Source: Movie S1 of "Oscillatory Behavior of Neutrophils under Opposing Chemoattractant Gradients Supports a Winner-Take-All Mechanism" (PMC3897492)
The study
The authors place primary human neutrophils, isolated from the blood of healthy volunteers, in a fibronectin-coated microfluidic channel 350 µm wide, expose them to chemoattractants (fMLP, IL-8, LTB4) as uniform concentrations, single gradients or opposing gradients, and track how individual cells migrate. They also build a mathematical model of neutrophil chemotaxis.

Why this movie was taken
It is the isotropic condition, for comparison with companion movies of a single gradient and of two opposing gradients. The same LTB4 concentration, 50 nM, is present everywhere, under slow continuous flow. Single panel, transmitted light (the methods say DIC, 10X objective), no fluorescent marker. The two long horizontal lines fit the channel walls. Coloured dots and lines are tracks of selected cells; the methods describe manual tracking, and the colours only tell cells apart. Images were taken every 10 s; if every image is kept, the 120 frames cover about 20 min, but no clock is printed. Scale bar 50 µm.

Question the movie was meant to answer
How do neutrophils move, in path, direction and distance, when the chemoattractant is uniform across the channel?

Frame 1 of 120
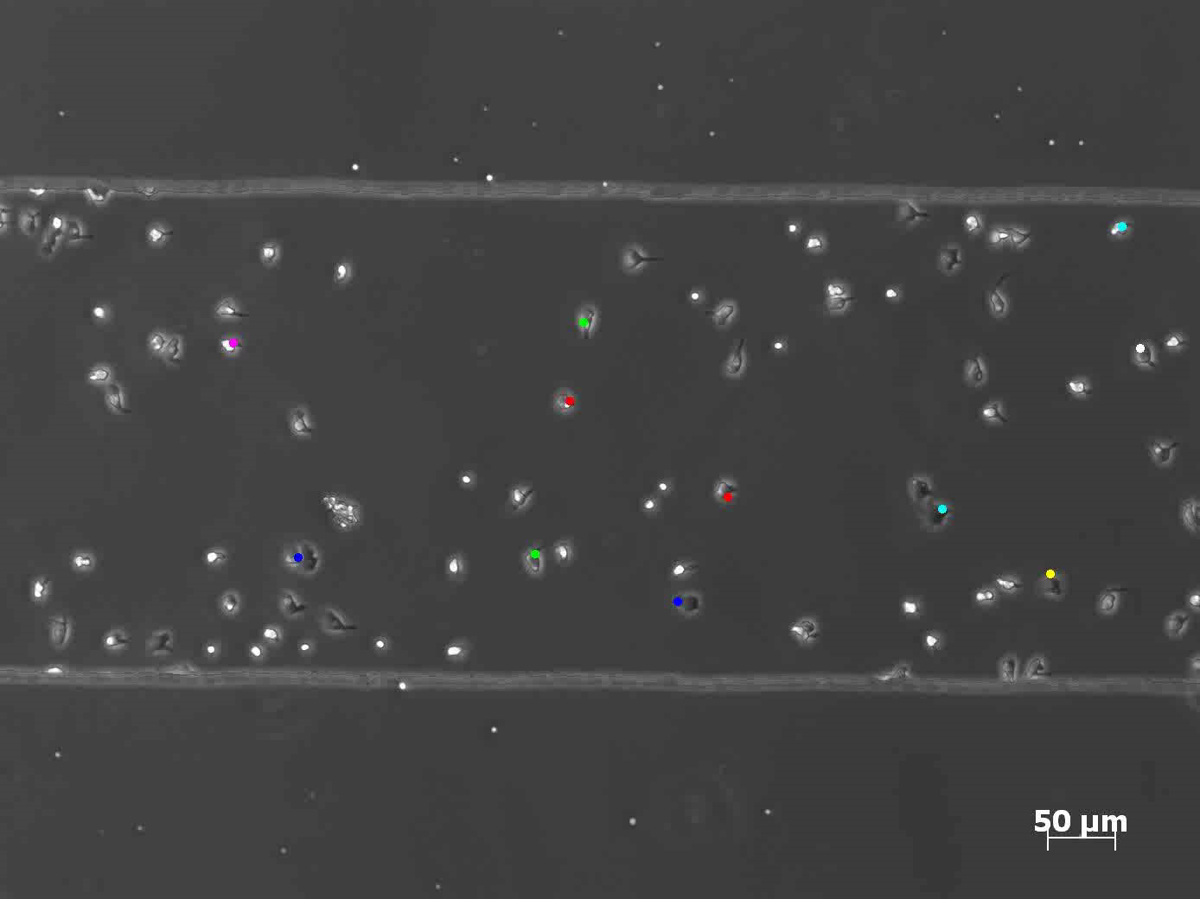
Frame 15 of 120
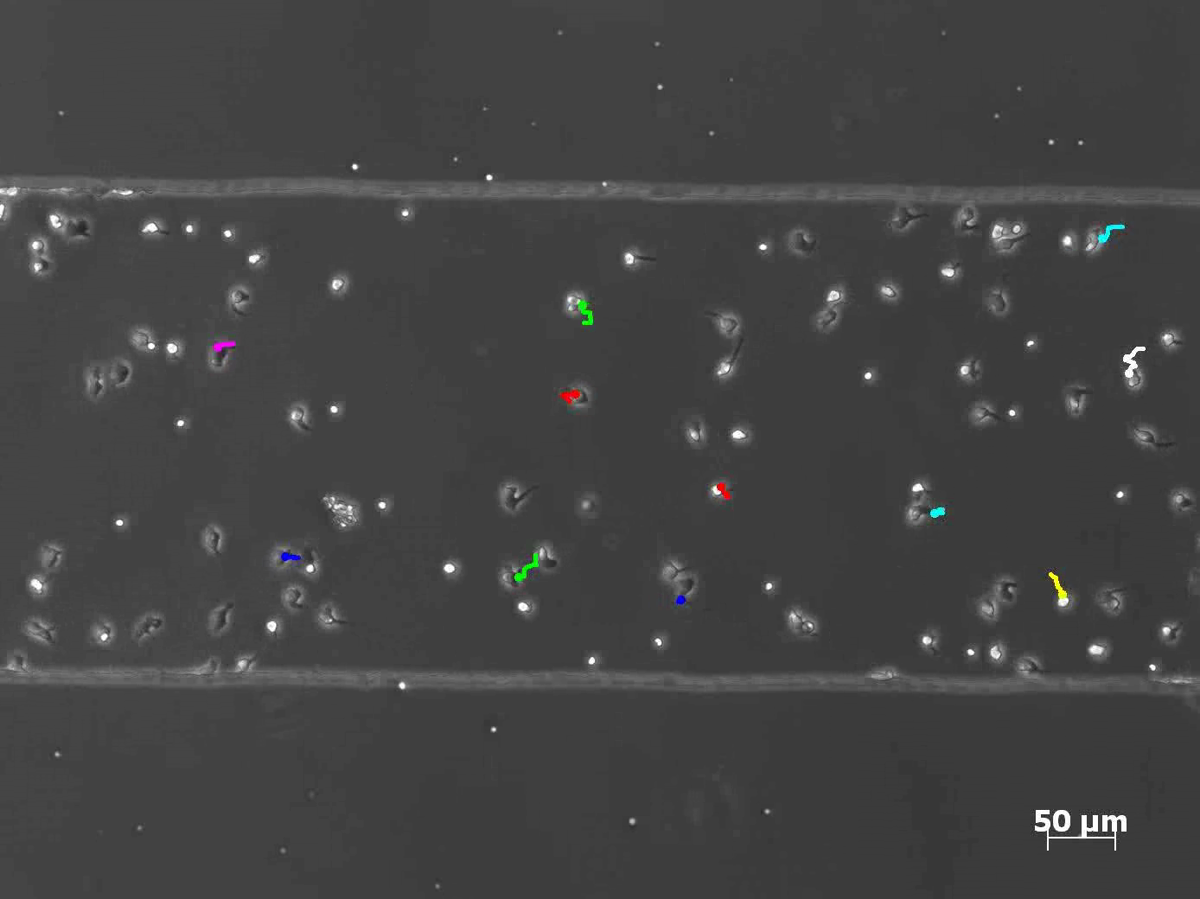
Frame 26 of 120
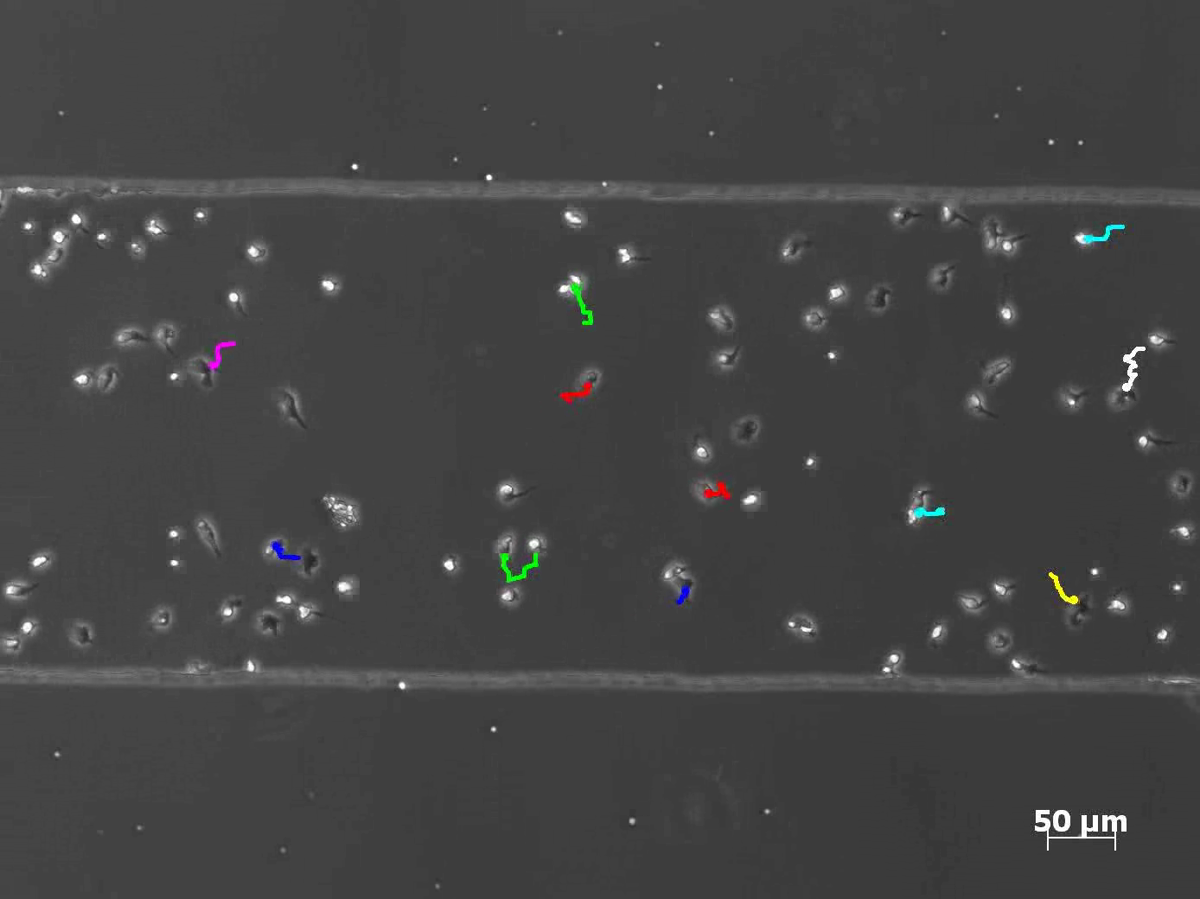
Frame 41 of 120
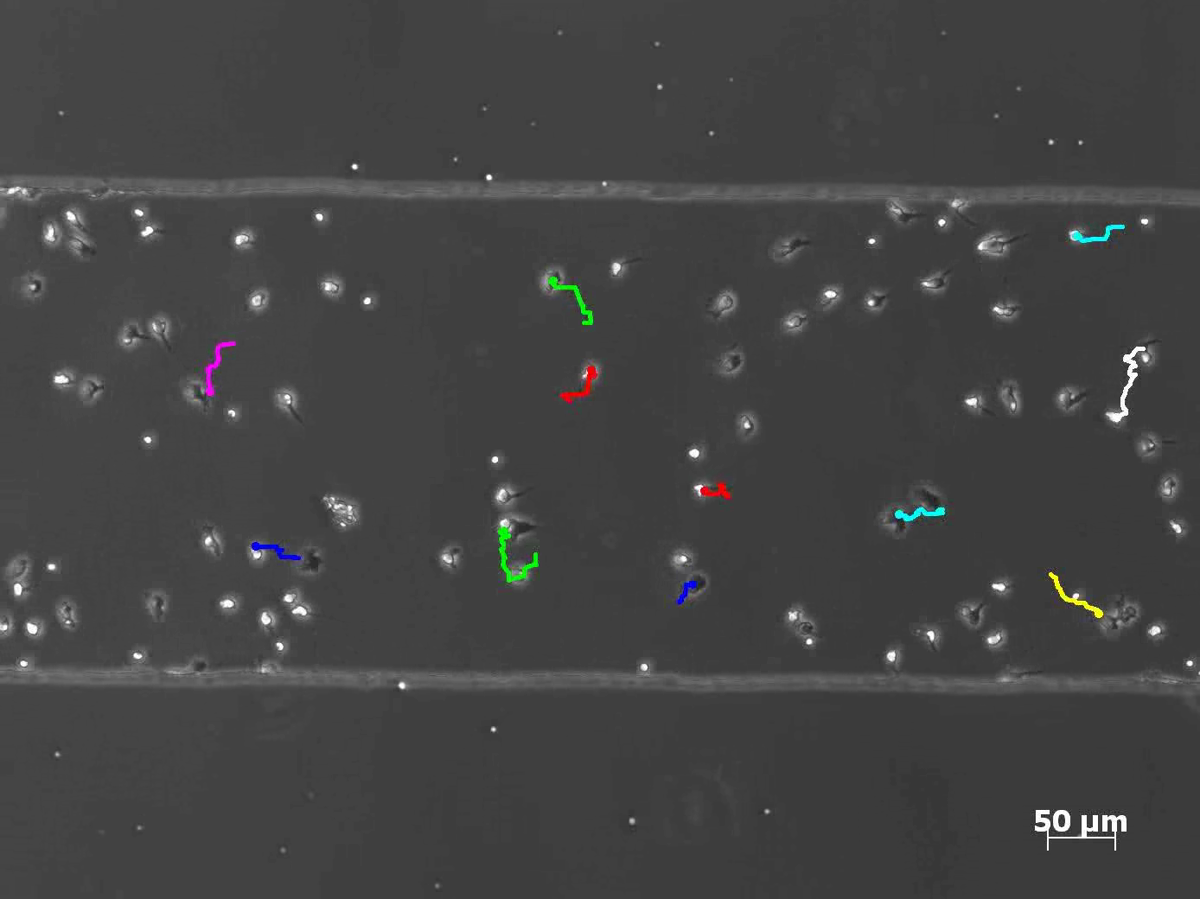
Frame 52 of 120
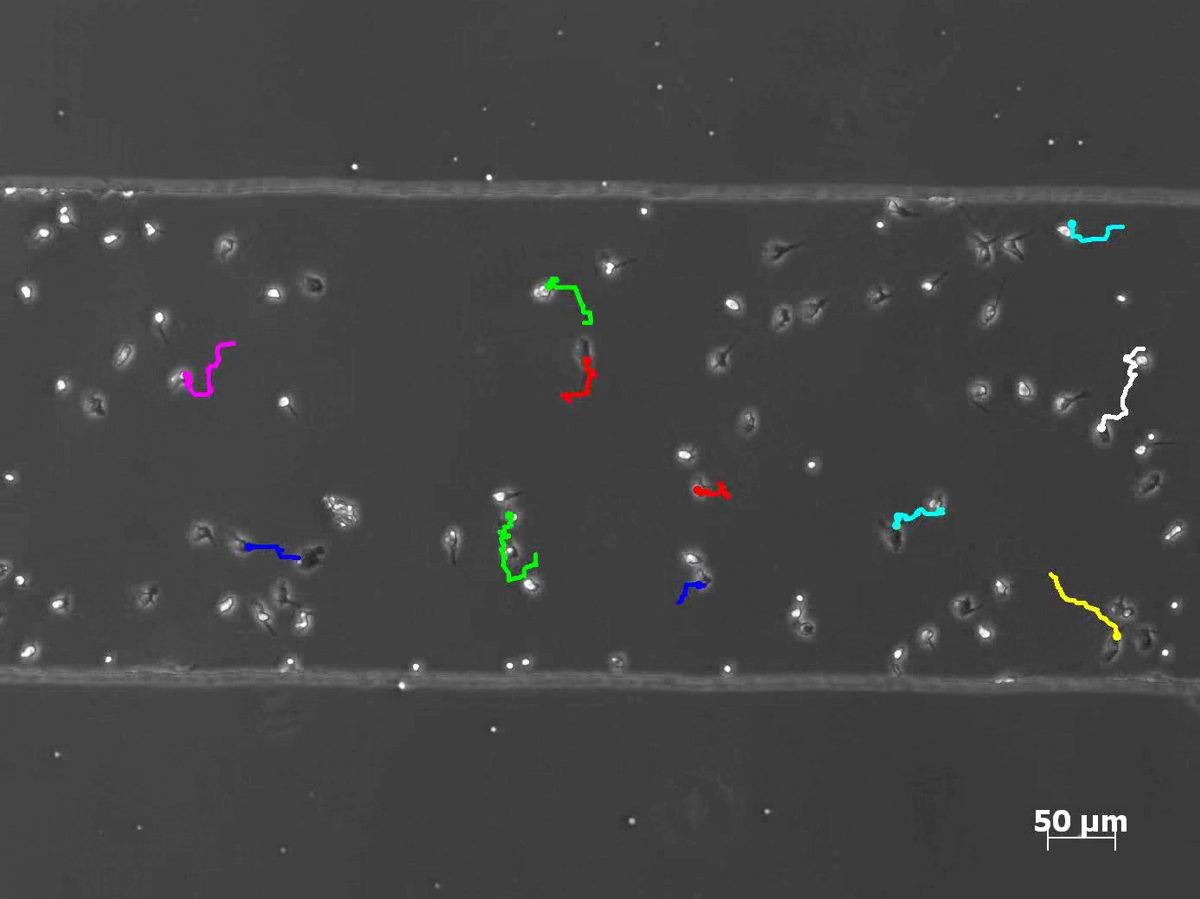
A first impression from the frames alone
Leftward bias along the channel although LTB4 is uniform. Seen: ten of 11 tracked cells finish left of their starts. Untracked cells lean the same way in both halves of the movie, while cross-channel displacements are mixed. Debris outside the channel stays fixed, so stage drift is not the cause. The lean weakens around frames 76-95 and returns, and single cells ignore it. Known: shear can bias neutrophil polarity. Inference: slow flow, or depletion of LTB4 along the channel, tilts front placement. The isotropic control would then carry a hidden cue that also adds to the gradient conditions.

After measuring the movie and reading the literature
Neutrophils drift along channel despite uniform attractant
In one movie where the attractant should be equal everywhere, 118 of 157 tracked paths of human neutrophils ended further left along the channel, and two companion gradient movies show the same one-way drift; steering by the liquid flow is the likeliest cause, but it was not tested.

The test that would settle the cause - reversing or stopping the flow, or simply knowing its direction - cannot be run on these files. What follows separates what is seen from what is inferred.

Seen. Neutrophils in uniform LTB4 are expected to wander without a preferred direction. In Movie S1 they do not: 118 of 157 mobile track fragments end to the left, at a mean 1.23 um/min (CI 0.89 to 1.56), with no net motion across the channel. Fragments repeat cells, but the lean stands in the first 30 frames (55 of 68) and in long tracks (35 of 42). It is present in every time window; the reader's dip at frames 76-95 is within noise. Background and immobile objects stay put. Both companion movies lean the same way: 148 of 220 tracks in the single gradient and 340 of 436 in opposing gradients.

In S1 the lean is mostly a choice of direction: 300 one-minute steps left against 128 right, of nearly equal length, with tails mostly on the right. Some results cut the other way. Left steps are longer than right ones in S2 and S3, slow steps in S1 drift slightly left, and the lowest fifth of the S2 channel shows no lean. Some passive push is therefore not excluded.

Inferred. Medium flows steadily along this axis, at a wall shear rate I estimate at 40-75 per second. Neutrophils are reported to travel downstream on ICAM-1 and along the flow on fibronectin, at higher shear. Flow steering is the simplest cause, at about 60%. A cell-made LTB4 gradient, passive pushing, or a fixed gradient of the rig remain. Floating cells, jumps, streaks and the device drawing did not reveal the flow direction, so I cannot say downstream or upstream.

Source paper. The authors describe isotropic motion as a persistent random walk and score movement across the channel. Figure S2A is blind to this axis; Figures S2D and 3 draw tracks without start points. The paths are plotted, the bias is not reported where I looked. The cross-channel conclusions are not overturned; the isotropic condition is simply not free of direction in this one movie.

What is new beyond PMC11552338, the nearest paper opened, is the lean in purified neutrophils in nominally uniform LTB4 and in gradients, at low estimated shear. It is a new case of a known kind, useful as a warning for flow-based chemotaxis assays. Record the flow direction, then reverse it.

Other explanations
(1) Axial LTB4 gradient made by the cells, by depletion (drives upstream) or by secreted attractant swept along (drives downstream): about 15%. For: fits the tilted front choice equally well. Against: at about 0.3-0.6 mm/s mean flow the field is crossed in seconds, so a gradient should be weak (inference, not measured).
(2) Passive pushing or slipping of loosely attached crawling cells: about 15%. For: slow steps in S1 drift left, -0.19 +- 0.07 um/min, and left steps are longer in S2 and S3. Against: immobile objects do not drift consistently (12 in S1 -0.001, 37 in S2 +0.044, 117 in S3 -0.055 um/min); slow steps in S2 (+0.013 +- 0.073) and S3 (-0.047 +- 0.039) show none; S1 step lengths are nearly equal. Buffer cells under flow hardly move (Figure S2), but they are not activated, so this is weak evidence.
(3) A substrate, temperature or other gradient fixed to the rig: about 10%. Not separable from flow without reversal.
(4) Stage drift or hand selection of cells: excluded. (5) Sampling noise: very unlikely (CIs in three movies).

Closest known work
PMC11552338 (opened at passages): nearest. Human neutrophils on fibronectin at 200 /s prefer to move along the flow. Same: species, coating, bias under flow. Differs: whole blood with platelets, higher shear, known flow direction, no imposed uniform LTB4.
PMC10651737 (opened at passages): review reproducing Valignat 2013; primary neutrophils on ICAM-1 go downstream at 8 dyn/cm2, T cells upstream. Differs: ligand and shear. The original was not found or opened.
PMC6527389 (opening only): CD4 T cells upstream on ICAM-1, downstream on VCAM-1.
Left as new: the measured axial lean in a nominally isotropic LTB4 control and in two gradient movies of this paper, at low estimated shear. Seven searches found no report of this; search covers only titles and abstracts of open papers.

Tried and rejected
Flow direction from transient cells: displacement histograms and constant-velocity triplets gave no clear asymmetry (S2 slightly right-heavy), and the method was never validated on a known flow, so this null result carries no weight. Slip-like jumps: short ones (9-25 px) are left-heavy in all movies (14 v 5, 47 v 15, 60 v 23), as fast left crawling would give, longer ones are mixed, and S3 events include wall texture. Streaks in S3 give an axis, not a sense. A first detection included the wall and was replaced. S3 after frame 300 dropped because registration jumps by about 3 px. I withdraw, as general claims, 'direction and not speed' (S2 and S3 disagree) and 'opposing gradients weaken the cue so cells follow flow more' (S3 cells are also faster and the movies are single recordings).

